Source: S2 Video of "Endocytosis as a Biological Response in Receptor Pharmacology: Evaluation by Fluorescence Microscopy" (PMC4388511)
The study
The authors develop an image-analysis method to measure, in living cells over time, how the location of fluorescently tagged G-protein coupled receptors responds to drugs. Most of the work uses the mu opioid receptor; they also try other receptors and host cells.

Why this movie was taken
It is part of the test of the method on a second receptor. Parental Flp-In T-REx HEK 293 cells (the caption's "HEK 203" appears to be a typo) were transiently transfected with the delta opioid receptor carrying yellow fluorescent protein at its C-terminus (DOP-YFP). The grey signal is YFP, so it shows where the tagged receptor is. Cells are treated with 10 µM DTLET, an enkephalin analogue and opioid agonist, for 30 minutes; the exact moment of addition relative to the first frame is not stated. Single panel, live epifluorescence, 63x oil objective, 37 °C; probably a maximum projection of a z-stack (15 planes, 0.49 µm apart), though the caption does not say so. One frame every 2 min, 15 frames, clock 00:00 to 28:00 (minutes). Scale bar 15 µm.

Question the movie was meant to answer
Does the distribution of DOP-YFP within the cells change during agonist treatment, and if so, when and where?

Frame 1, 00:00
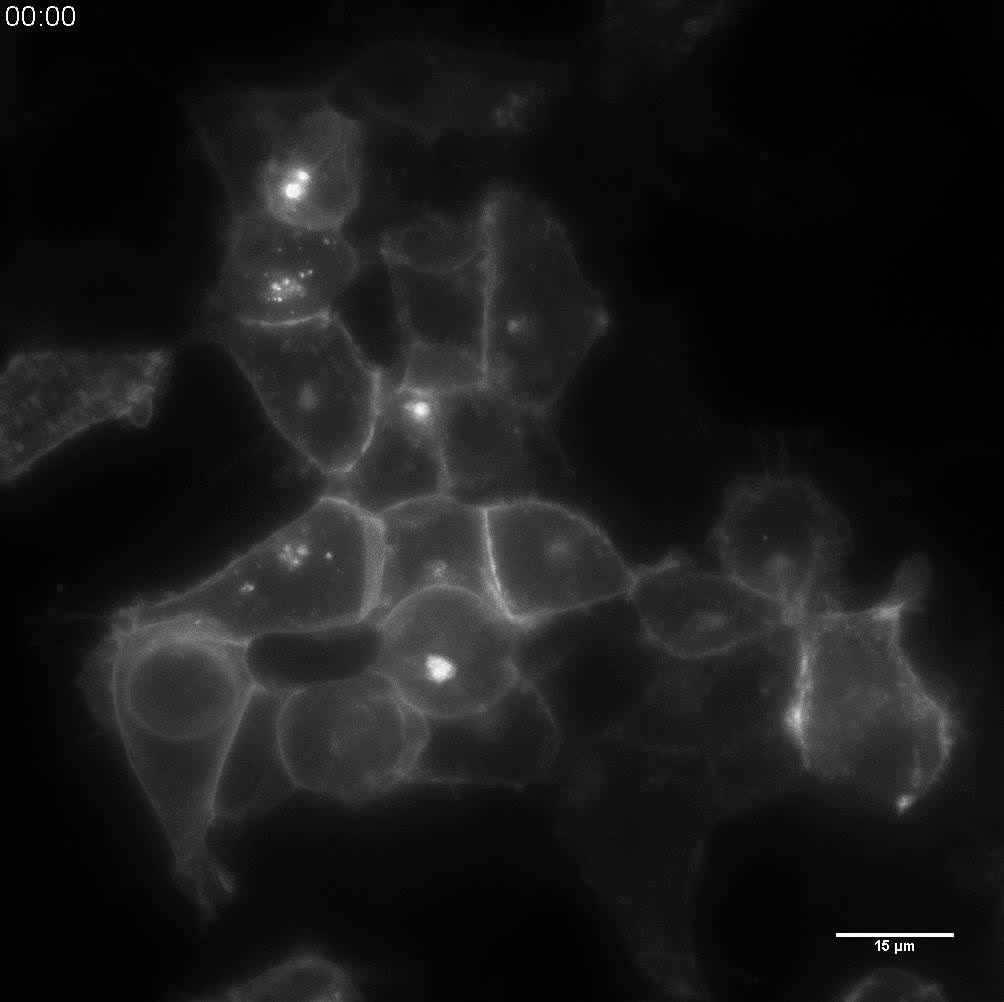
These HEK 293 cells carry the delta opioid receptor, a seven-pass membrane protein made in the ER, processed in the Golgi and delivered to the plasma membrane, where its opioid-binding site faces outward and its YFP-tagged tail faces the cytosol. From other work, an agonist such as DTLET activates Gi/o signalling. GRK2/3 then phosphorylate the tail, arrestin binds and clathrin-coated pits carry receptors into endosomes, from which DOP is degraded in lysosomes or recycled, depending on the agonist (PMC7244497). The experiment asks whether DOP-YFP makes that move from surface to vesicles.

At this point most expressing cells still hold much of their receptor at the surface: DOP-YFP draws fairly continuous outlines, strongest at cell-cell contacts, where two membranes lie together and are seen edge-on. Several cells show only a hazy internal patch, probably Golgi-region receptor in transit. Others already hold internal receptor: the elongated cell of the central row has a group of bright puncta, the cell below the uppermost bright clump has a punctate juxtanuclear cluster, and three cells contain one large bright clump. These could be biosynthetic backlog, lysosomes or constitutive endocytosis. One cell shows a ring around the nucleus, suggesting receptor in the nuclear envelope and ER. Expression varies widely, as transient transfection predicts. Because the time of drug addition is unknown, early internalization is not excluded, so new puncta must be judged cell by cell against this baseline.

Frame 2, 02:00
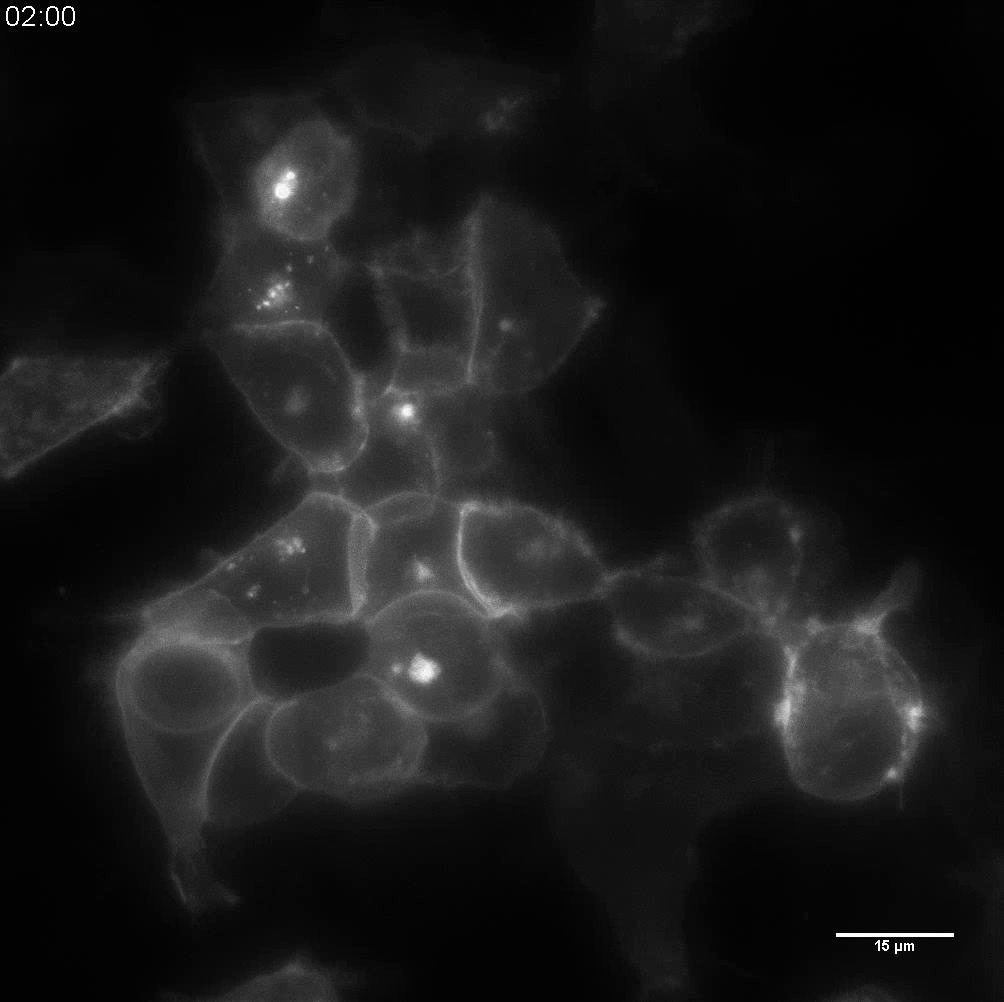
Most DOP-YFP is still at the plasma membrane, with no general shift into vesicles: the cells keep continuous outlines and bright contacts, and most cytoplasm stays free of new puncta. If agonist is already present, phosphorylation and arrestin binding could be under way, since neither would necessarily alter this picture. Receptors gathering in clathrin-coated pits would also be hard to resolve here.

Two cells show small internal differences. The round cell gains a dot beside its large clump, and its upper neighbour's juxtanuclear patch becomes more compact and brighter. These could be early endosomes, but movement of existing compartments or a focal change is equally plausible.

The clearer event is mechanical. The straight contact of the oval cell bows by about 2 µm into its neighbour, the small round cell on the right moves inward by about 1 µm, and the rightmost cell rounds up, leaving bright foci along its edge. These figures leave out a shift of the whole field by roughly 1.5 µm in the same direction, which exaggerates the apparent inward movement. The shape change is probably actomyosin contraction or loosened adhesion; the foci may be folded or retracting membrane rather than receptor clusters. One interval cannot tie this to DTLET.

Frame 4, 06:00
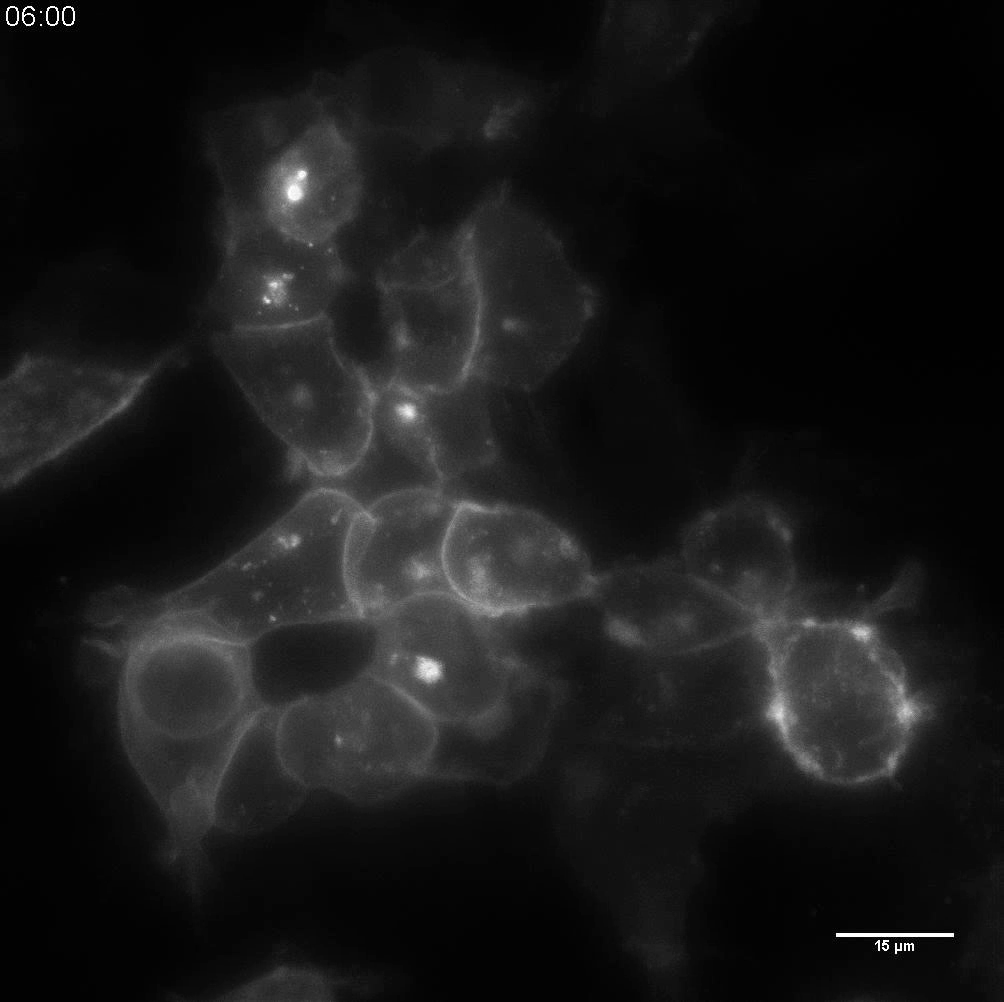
Some cells are beginning to concentrate DOP-YFP in patches and puncta just inside the surface, the first change that looks like agonist-driven endocytosis. The effect is still small: visible puncta across the field rise by less than a tenth. The lower cell gains a compact dot by 04:00, the elongated cell shows extra fine dots through its cytoplasm, and faint puncta appear in the small round cell on the right and in the upper half of the rightmost cell. Clathrin-coated vesicles delivering receptor to early endosomes would probably look like this. In the bright oval cell, a broad patch beside the contact brightens gradually through both intervals; it may be receptor gathering, but tilted or ruffled membrane could look the same.

The response is partial and uneven: outlines and contacts remain strong, and the cell with the perinuclear ring shows no clear puncta. The rightmost cell's rim becomes more beaded, but its largest foci stay at the edge, so they could be membrane folds or clustered receptor and are not proof of uptake.

Mechanical change continues: the oval cell bulges further into its neighbour, by a little over 1 µm, and the ring-bearing cell loses a thin side flap from its tapered process, while the process itself keeps its length.

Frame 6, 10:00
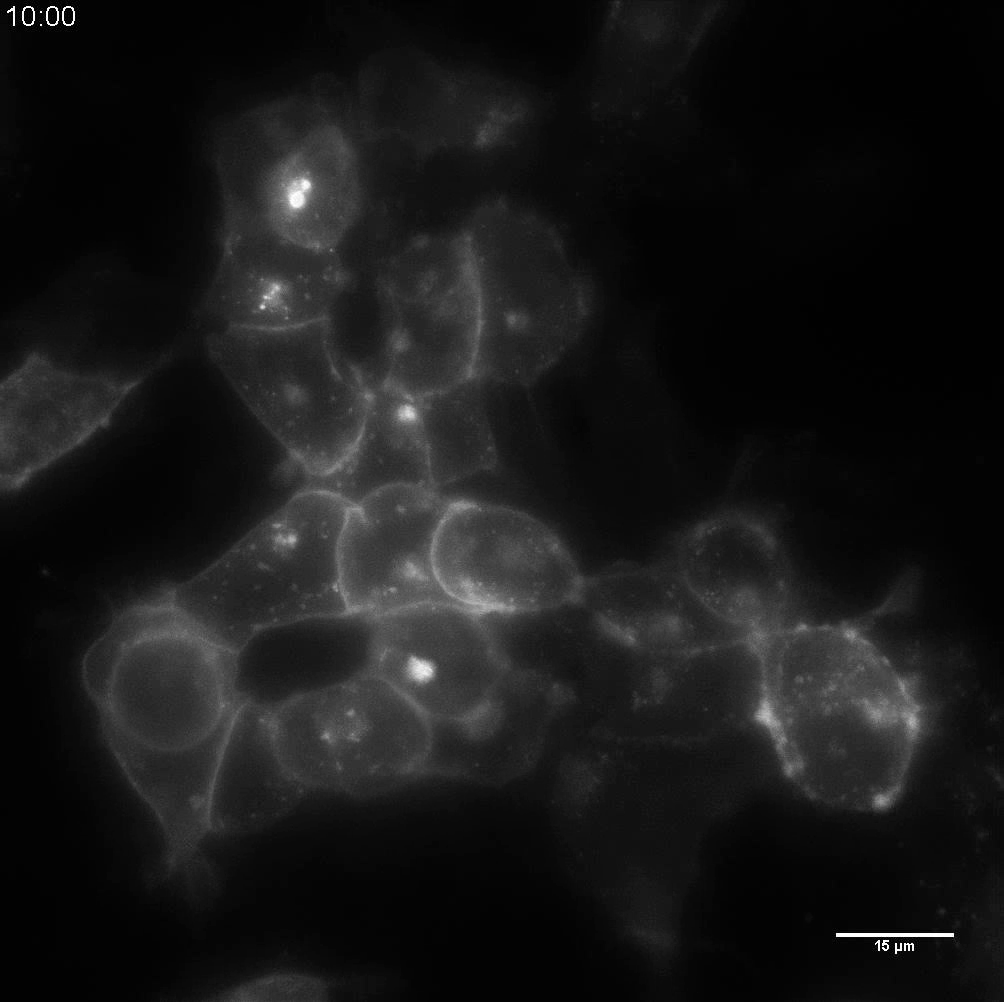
Endocytosis now appears to be under way in many of the DOP-YFP cells, which strengthens the reading at 06:00: visible puncta rise by about half over these two intervals. In the rightmost cell, the faint puncta of its upper half are clear by 08:00 and more numerous at 10:00, while parts of its rim become thinner and more broken. Receptor is therefore probably moving from surface into early endosomes, although the broad bright band near its right edge could be folded membrane. Small puncta also multiply in the small round cell and its neighbour, and the lower cell builds a central cluster, probably endosomes moving inward along microtubules or gathering by fusion.

In the oval cell, the patch at its tapered end fades as fine puncta appear, so that signal may have been ruffled membrane; the broad patch beside its contact persists.

Uptake remains incomplete, since contacts still hold receptor. The ring-bearing cell shows no clear puncta, but its nucleus shifts and its side bulges outward, mostly after 08:00. The rightmost cell lengthens about 2 µm, so its shape change is not simply progressive rounding.

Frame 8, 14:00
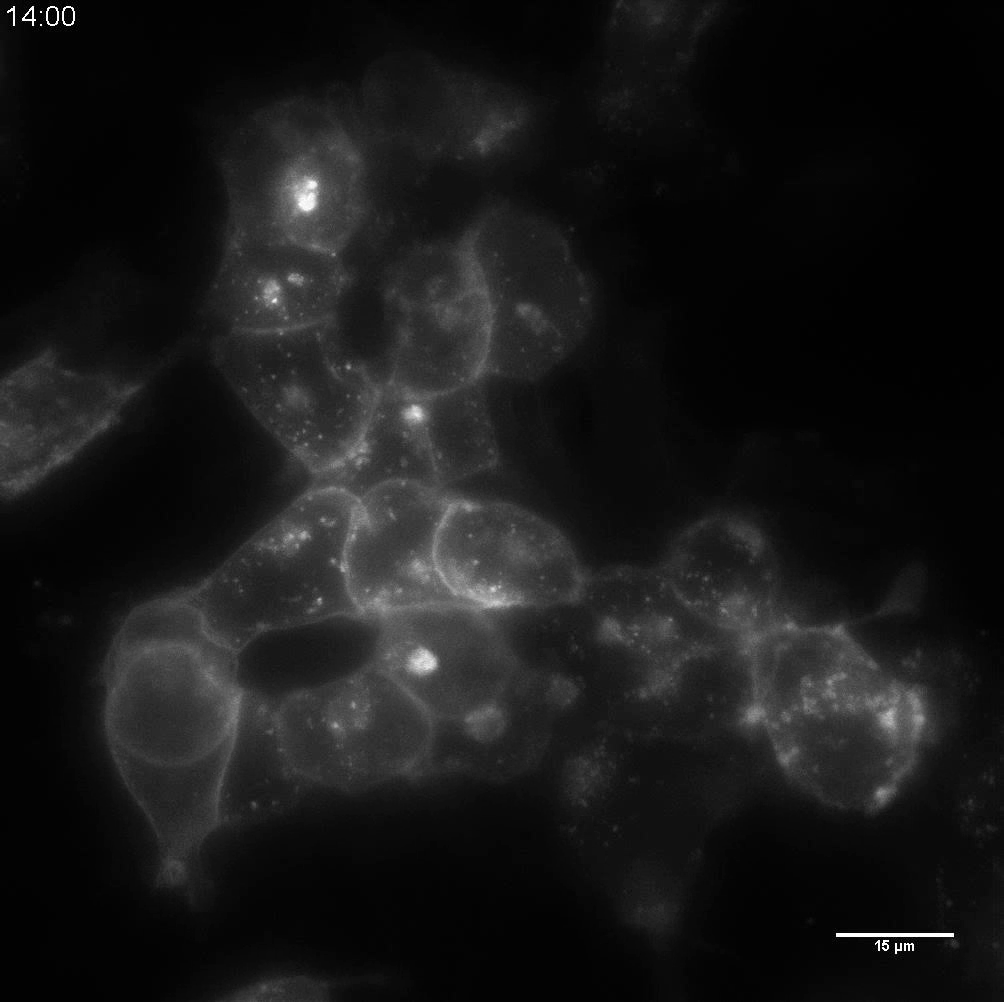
Receptor uptake now appears to outpace return to the surface in most DOP-YFP cells. Puncta multiply through both 12:00 and 14:00, rising by about half again, a steady build-up that is hard to explain by focus alone, and total signal stays nearly constant, as redistribution of existing receptor predicts. The wedge-shaped cell above the central row fills with small scattered dots, and a bright group forms against the outer side of its lower border, probably in the adjoining cell. The elongated cell gains larger, brighter puncta, some of them added to the group it held from the start. These are probably early endosomes, growing as they fuse and receive more vesicles.

In the rightmost cell, puncta collect into a band across the interior while its left rim continues to dim, the best local evidence here for surface-to-endosome transfer. Many contacts still retain receptor.

Two cells stand apart. The ring-bearing cell has a smooth outline and no clear puncta, and the round cell with the large clump gains almost none; perhaps heavy expression or internal retention masks or limits uptake. In the ring-bearing cell the side bulge draws back about 3 µm, and the nucleus moves roughly 2 µm toward the tapered end, leaving a thin-walled, puncta-free dome behind it. The lower cell's central cluster has fewer bright dots but more fine ones around it.

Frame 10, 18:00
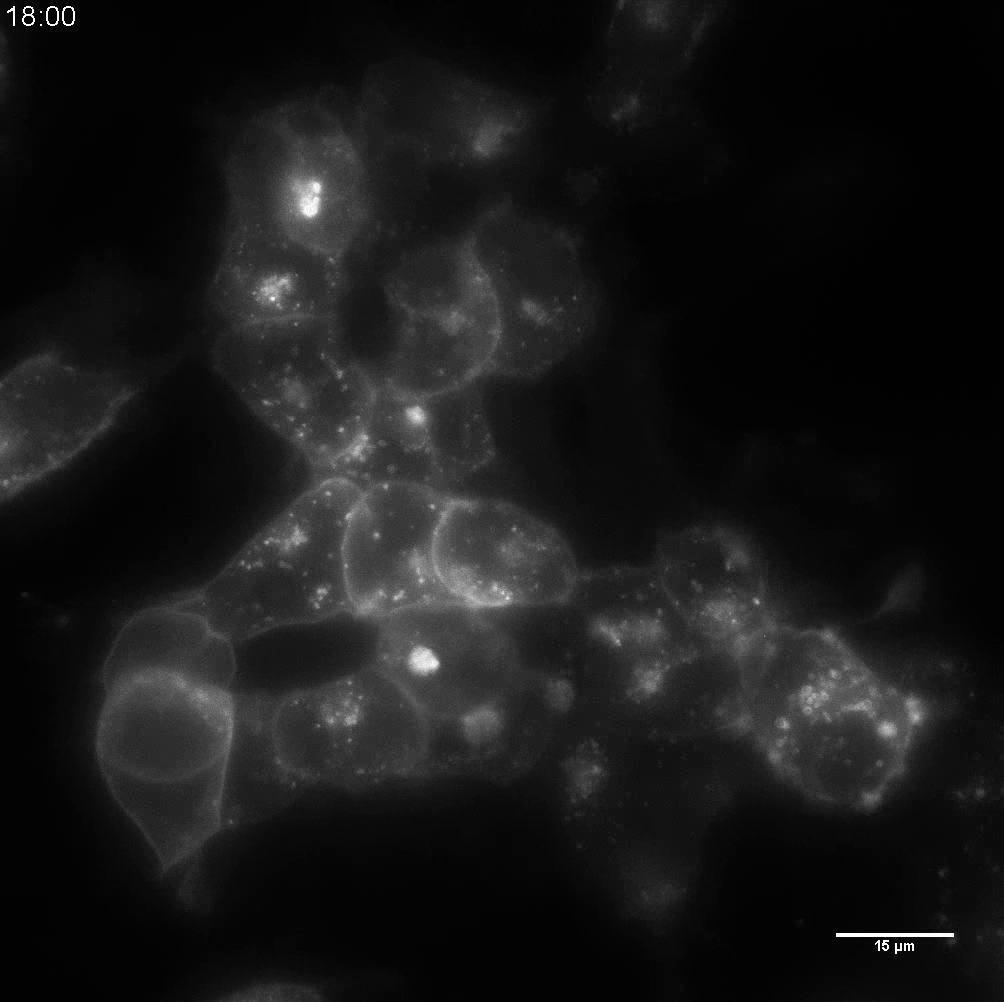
Internalized receptor is now being gathered and sorted as well as taken up: DOP-YFP endosomes become larger and brighter, while the number of separate puncta stops rising after 16:00. In the rightmost cell, several puncta look like small rings about 1 µm across, clear by 16:00 and again at 18:00. That fits receptor on the outer membrane of swollen or fused endosomes. Its left rim loses most of its remaining signal in these two intervals, so little of the original surface pool is left there. The cell below the uppermost bright clump, which held a juxtanuclear cluster from the start, draws a separate side group back into it after 16:00, and the neighbours left of the rightmost cell also form tighter clusters. Dynein-driven transport along microtubules probably brings these endosomes inward. Whether they go to lysosomes or recycle cannot be told without a compartment marker.

The lower cell's central cluster gains more dots. The central-row contacts still hold receptor, while the contacts around the clustering cell weaken, though focus may contribute there.

The ring-bearing cell still lacks clear puncta around its nucleus. The nucleus moves another 2-3 µm toward the tapered end, enlarging the clear dome behind it, and signal brightens beside it, perhaps in ER or Golgi.

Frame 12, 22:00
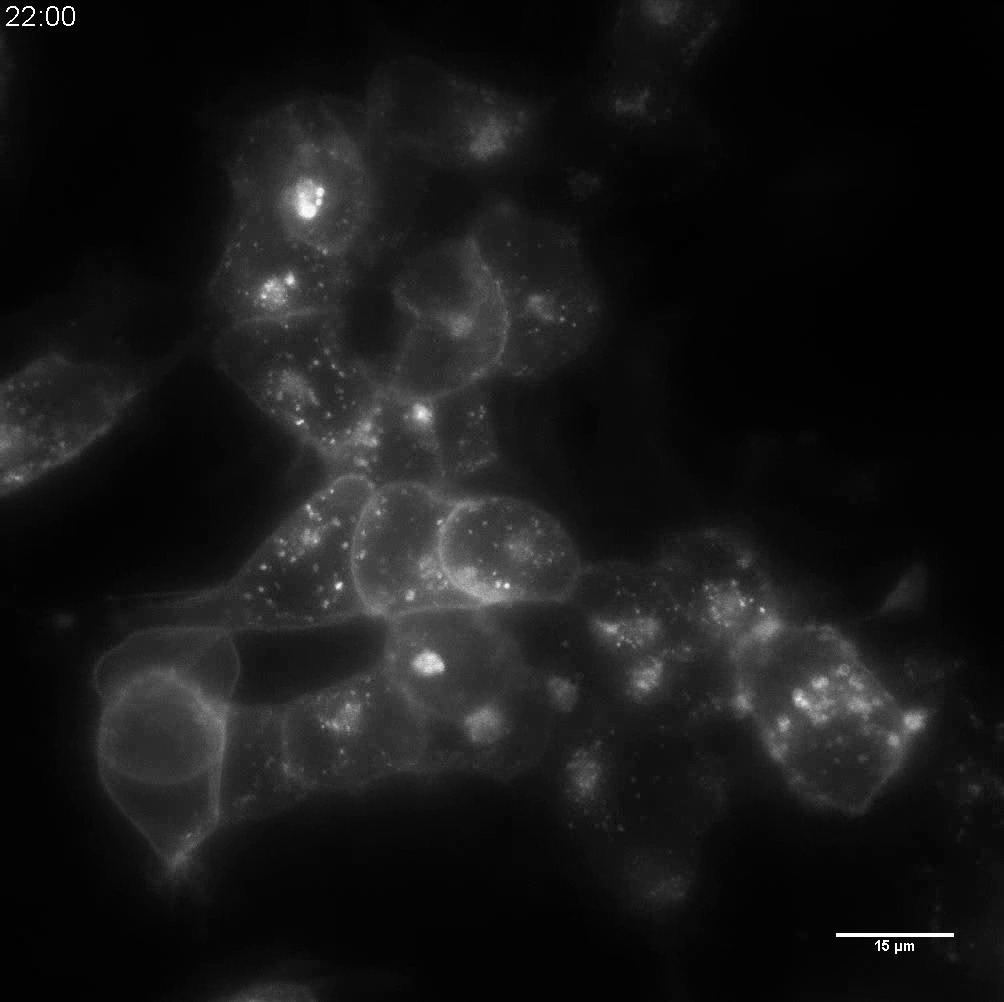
Receptor-filled endosomes are still growing and clustering, while the surface pool falls further in responding cells. In the rightmost cell, most of the small rings give way by 20:00 to larger, brighter bodies packed across its upper half, which remain at 22:00 with an occasional ring among them. This probably reflects endosome fusion or tight clustering, though receptor moving into internal vesicles, or a focus shift, could also fill in the rings.

The wedge-shaped cell above the central row loses much of its lower-right outline while keeping many bright puncta, consistent with continued transfer inward. The elongated cell below it behaves differently: its tight group near the contact loosens into separate dots spread through the cytoplasm, so endosomes there are being moved around, not steadily gathered at the nucleus. Central-row contacts still retain receptor.

The ring-bearing cell still shows no clear puncta around its nucleus, but one or two bright dots now lie along the edge of its tapered end, perhaps a little uptake or folded membrane. Its nucleus stops advancing, and the dome above it flattens by about 2.5 µm over both intervals, probably through altered adhesion or tension, without an obvious link to uptake.

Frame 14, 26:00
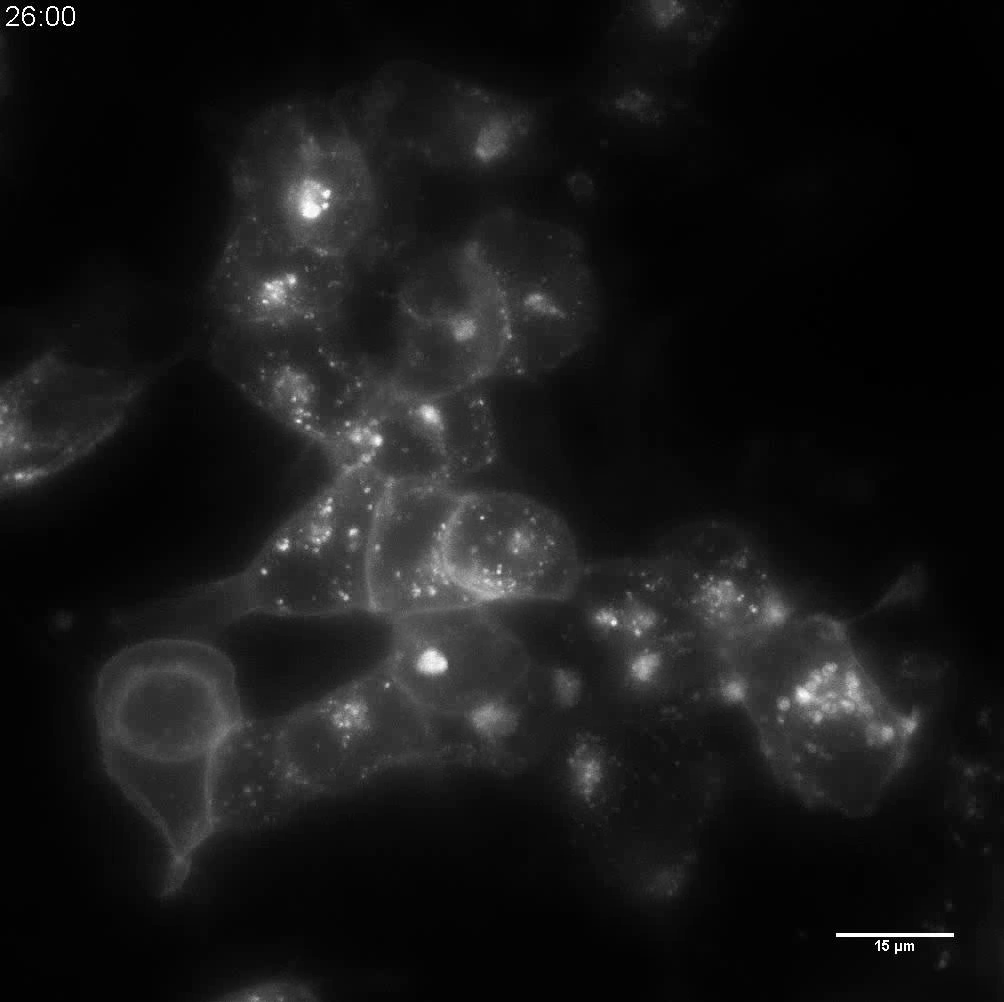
DOP-YFP is still moving inward, and the slower cells are now joining in. The oval cell in the central row gains many puncta, mostly by 24:00, several beside the contact with its neighbour, so that retained surface pool is probably feeding endosomes too, although the contacts themselves are not clearly dimmer. The curved contact between the two upper cells turns from a smooth line into a softer, broken one with dots alongside. Outlines soften elsewhere too, so a focus shift may exaggerate this loss.

In the rightmost cell, the large bodies draw into a tighter, brighter cluster beside the nucleus, leaving only a few dim dots in the lower half. Larger bodies also collect where the wedge-shaped cell's lower tip meets its neighbour, probably mostly on the neighbour's side. Both suggest endosome transport and fusion; lysosomal delivery is possible but unmarked.

The ring-bearing cell still shows only a few bright dots at its tapered end. Its nucleus moves roughly 2.5 µm back from that end, mainly after 24:00, reversing its earlier shift. The elongated cell's contact with the central row straightens, probably reflecting changed tension between the cells.

